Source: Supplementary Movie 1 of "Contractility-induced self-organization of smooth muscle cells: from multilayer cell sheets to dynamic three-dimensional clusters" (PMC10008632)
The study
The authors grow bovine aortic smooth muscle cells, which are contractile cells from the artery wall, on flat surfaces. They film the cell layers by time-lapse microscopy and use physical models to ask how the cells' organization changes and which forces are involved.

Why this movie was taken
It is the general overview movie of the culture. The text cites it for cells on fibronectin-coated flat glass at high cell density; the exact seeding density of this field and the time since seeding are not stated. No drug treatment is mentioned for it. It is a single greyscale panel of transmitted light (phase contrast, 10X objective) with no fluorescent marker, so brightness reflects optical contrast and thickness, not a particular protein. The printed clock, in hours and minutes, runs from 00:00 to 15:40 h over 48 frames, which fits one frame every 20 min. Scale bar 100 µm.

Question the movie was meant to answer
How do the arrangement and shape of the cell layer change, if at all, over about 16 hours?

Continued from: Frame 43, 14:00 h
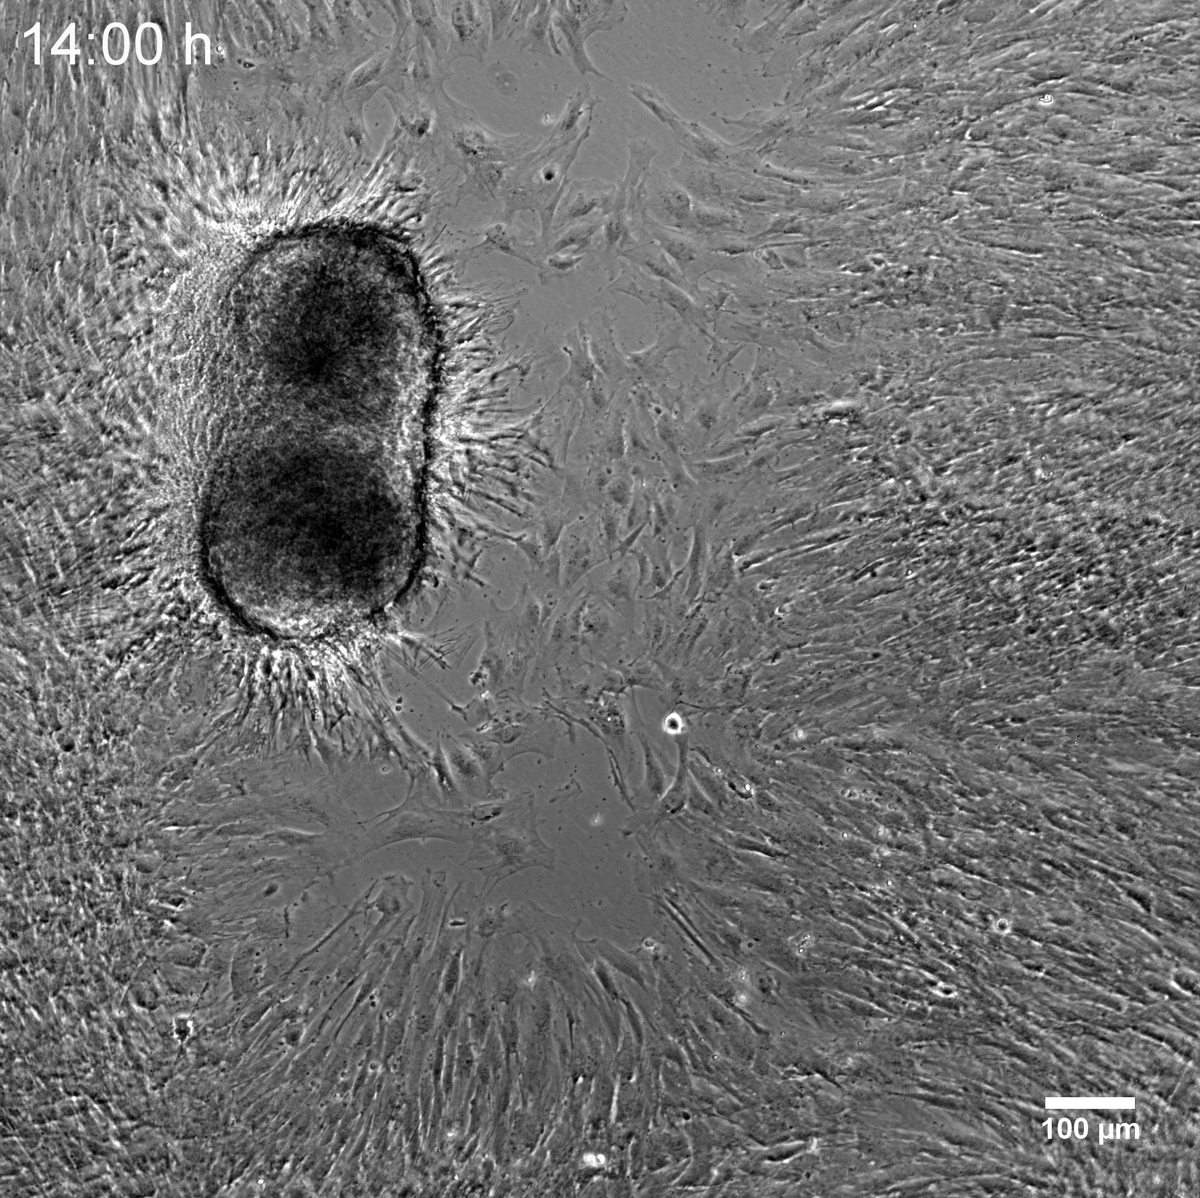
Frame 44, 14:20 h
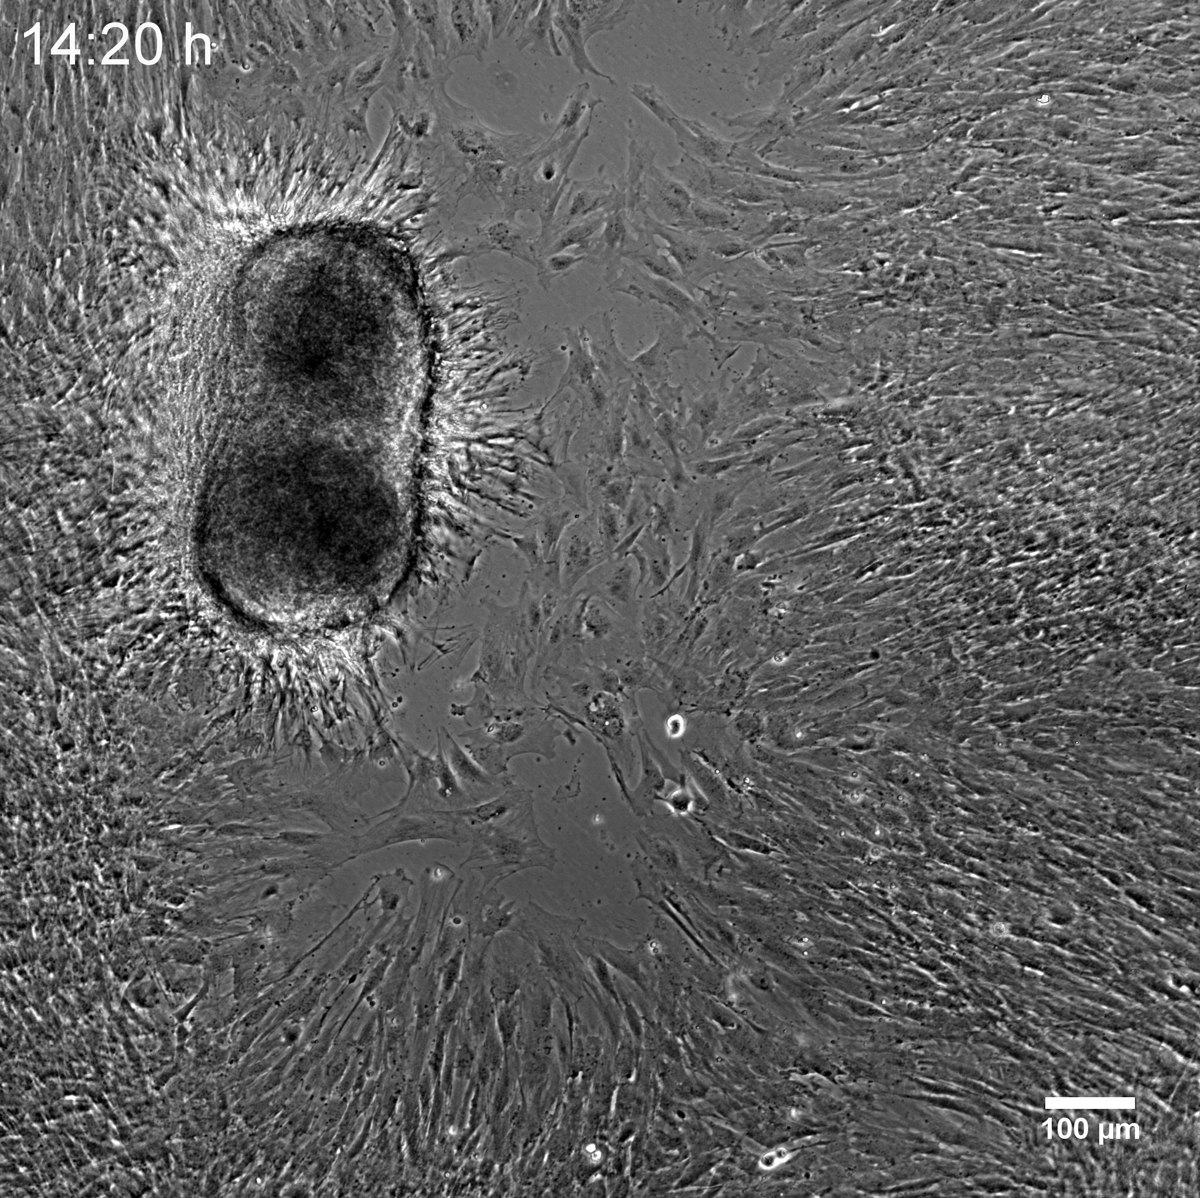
The merged body sheds more of its lower tethers with little recoil, so those strands probably carried only a small share of the remaining load. The long strands that still ran from its lower end toward flat cells in the clearing at 14:00 are largely gone. The few thin processes beside its lower-right corner now look cut off from the rim, while the cells near the strands' former outer tips stay spread. The lower end rises about 10 µm and the body drifts roughly 5-10 µm toward its left-hand arms. The right-hand fringe tips stay nearly put as the rim withdraws, consistent with continued drawing-out or spreading of those cells.

In the layer, the round cell beside the lower clearing becomes oval without separating. It remains attached, and mitosis is possible but unproven. A nearby cell newly rounds up, and a bright pair appears near the lower edge, probably daughters, so division continues. The clearings do not visibly close.

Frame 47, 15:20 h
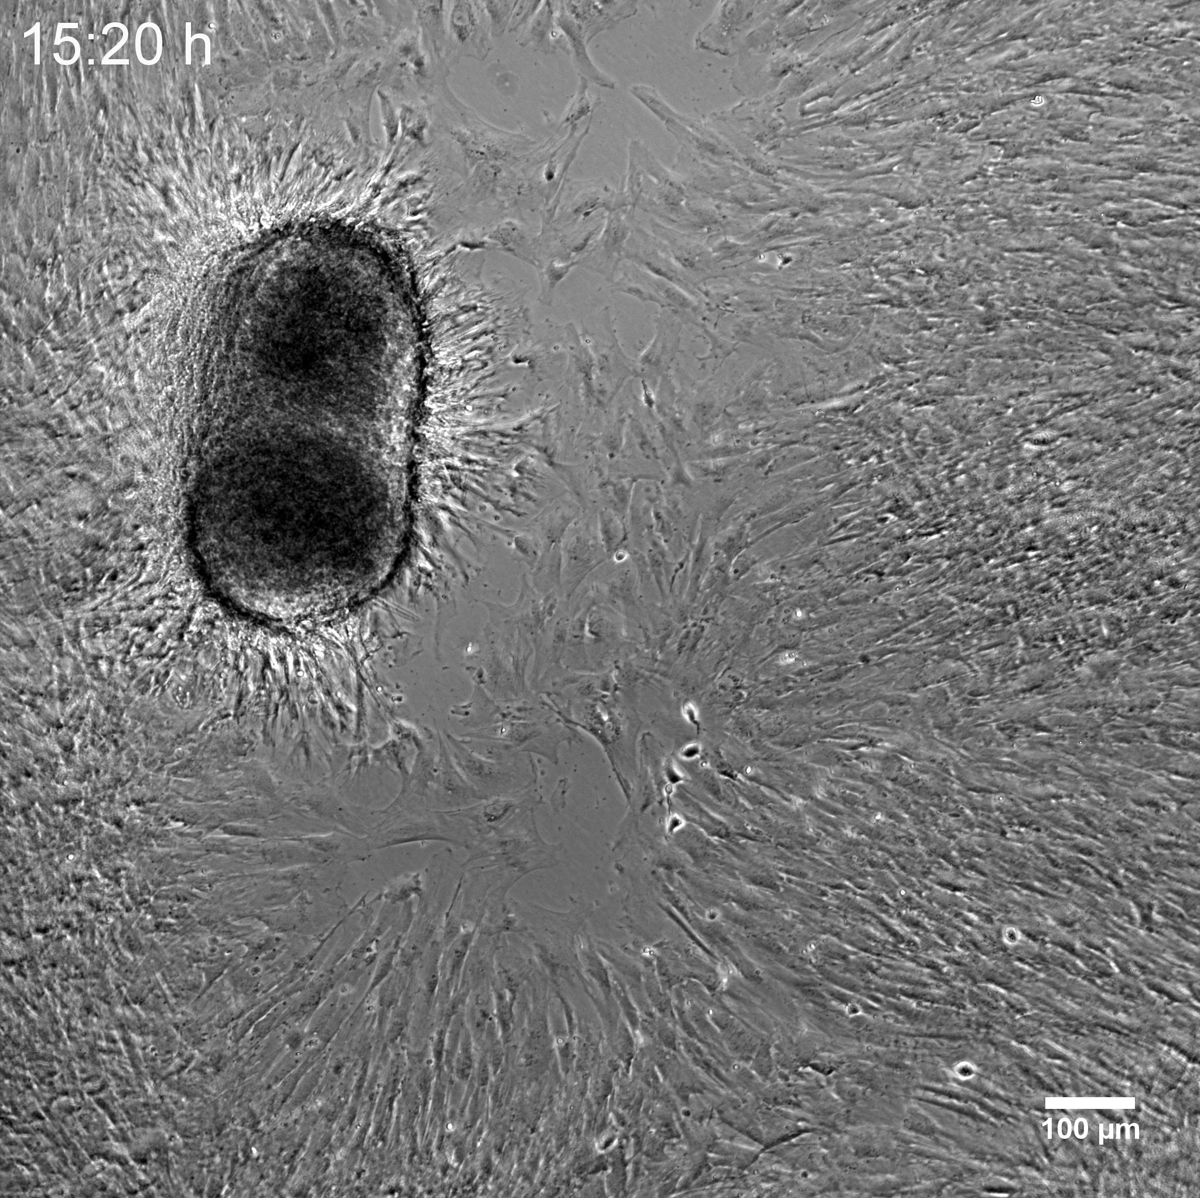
The merged body keeps settling without another large failure, while division repopulates its surroundings. It drifts only about 10 µm toward the left-hand arms over the hour, and its lower end rises slightly, bringing the two lobes about 10 µm closer with no abrupt recoil. The waist on its free right side is now nearly straight, and fine bands run along its left flank. This fits slow rounding by residual contractility and cohesion. Both lobes look darker, but brightness changes across the whole field, so further thickening is unproven. The last cut-off processes at its lower-right corner fade, while the right-hand fringe remains attached.

Both rounded cells beside the lower clearing divide by 14:40, which settles the earlier doubt about mitosis versus losing grip. By 15:20 each pair of daughters has moved to roughly 40-55 µm apart, along the clearing's margin, and begun to elongate. The pair near the lower edge flattens, and another cell rounds up in the lower-right stream. The lower clearing is smaller, its smooth area down by about 10% in the hour, probably because thin cell edges spread into it; the upper clearings remain open.

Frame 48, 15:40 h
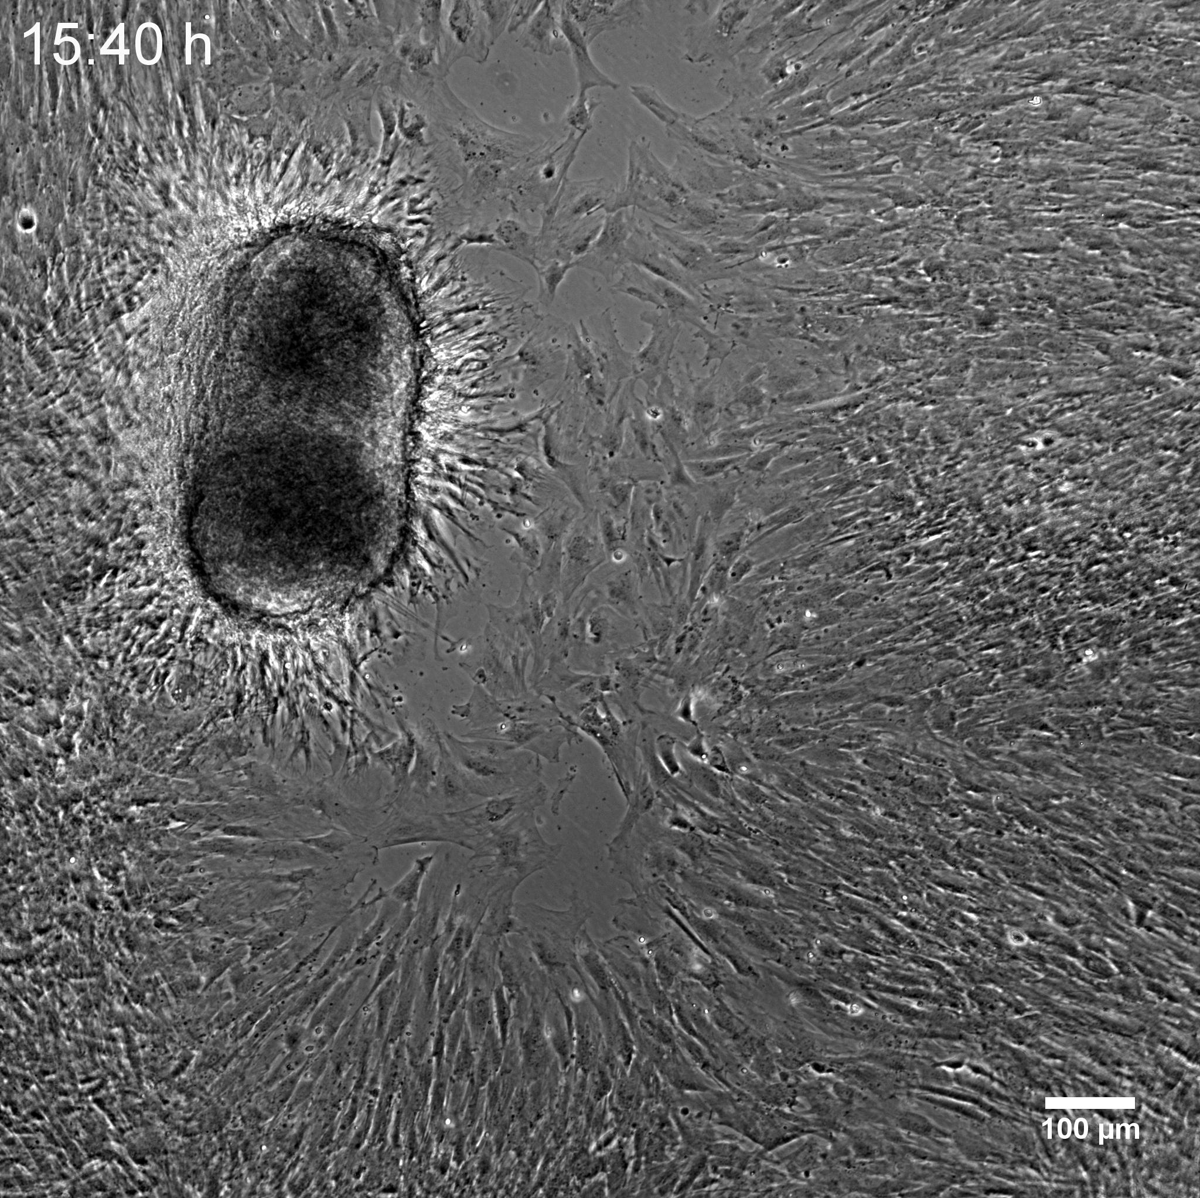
The merged body ends the movie close to rest, still held by its left-hand arms and right-hand fringe. It shifts by about 5 µm at most, with no anchor loss or recoil, so residual contractility is probably almost balanced by adhesion. Its outline is now a smooth oval, but two dark lobes remain inside, so the mounds have joined without fully blending. The slow creep since 12:00 adds up: the body has shortened from about 505 to 455-465 µm and its lobes have drawn about 45 µm closer, which fits gradual rounding. The rim looks paler, probably a focus or contrast effect.

In the layer, the daughters beside the lower clearing lose their bright rounded outlines and flatten, probably rebuilding adhesions. The round cell in the lower-right stream becomes low and elongated along it, and another rounds up at the left edge. The lower clearing is still open with crisp margins, but its smooth area is now only about half that at 07:40, so cells at its edges have been slowly covering the exposed glass.

Over 16 hours, the layer went from two anchored mounds to one compact body through stepwise detachment, most plausibly driven by stored contractile tension, although neither force nor its molecular source was measured here.

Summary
Smooth muscle cells grip the substrate through integrin adhesions while actomyosin tension pulls them together; the layer's shape probably depends on that balance. At 00:00 two thick mounds about 700 µm apart, with radial cells and a bridge between them, look stable. The lower mound's foot shows its first smooth, thin cells from about 02:20 and a clear thin patch by 04:20; tearing begins by 06:40, and by 07:40 the sheet has recoiled into its core. Detachment spreads around its flanks until 09:40. At 10:00 the upper mound tears on its opposite, outer side, and the mounds are drawn together. Between 11:40 and 12:00 the right flank releases, leaving one compact body about 505 µm long that then creeps and rounds, ending at about 455-465 µm with its two lobes about 45 µm closer. Recoil of up to 200 µm in 20 min favours stored tension over crawling. Meanwhile, cells left behind respread, division continues and the surrounding streams remain aligned. The lower gap slowly fills from its edges, and its open area roughly halves between 07:40 and 15:40.

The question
The arrangement changes drastically: a continuous layer with two mounds becomes one dense, smooth-edged oval body surrounded by thin, partly open cell cover. The movie answers this clearly for this field. The 00:00 frame shows the starting pattern, 07:40 and 10:00 the two ruptures, 12:00 the final large release, and 13:20 and 15:40 the compact body. Away from the mounds, the right-hand streams largely keep their alignment. The cause is answered only partly. Recoil supports stored tension, but force, height and adhesion were not measured, and stretched matrix could hold part of it: detached fibroblast sheets still shrink when actin remodelling is blocked (PMC13274700). Another movie of this study shows the same kind of tear at a mound's edge, but how common it is remains open, and the mounds' formation precedes this movie.

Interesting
1. Thinning precedes rupture: smooth flat cells mark the lower-left foot from about 02:20, and the patch grows about sixfold between 04:20 and 06:20, before the tear at 06:40-07:00. Local adhesion loss or overstretching may nucleate failure. I am moderately confident of the sequence, not the mechanism. Traction force microscopy with labelled adhesions, plus blebbistatin added before rupture, could test it.

2. The sheet leaves living, spread cells behind (07:40), and others respread between 12:00 and 12:40. It may split between layers, where cell-cell or matrix links are weaker than basal adhesions. That cells remain is certain; the splitting plane is probable. Confocal stacks with labelled membranes and stained fibronectin and cadherins would locate it.

3. Two dark lobes persist at 15:40 inside one smooth outline, and in another movie of this study two touching clusters still show two lobes after 24 h. The mounds may share a contractile surface while their cells mix little. I have low confidence, because darkness reflects optics and thickness as well as cell packing. Differently labelled cells in neighbouring mounds, imaged by light-sheet for days, would show whether they mix.

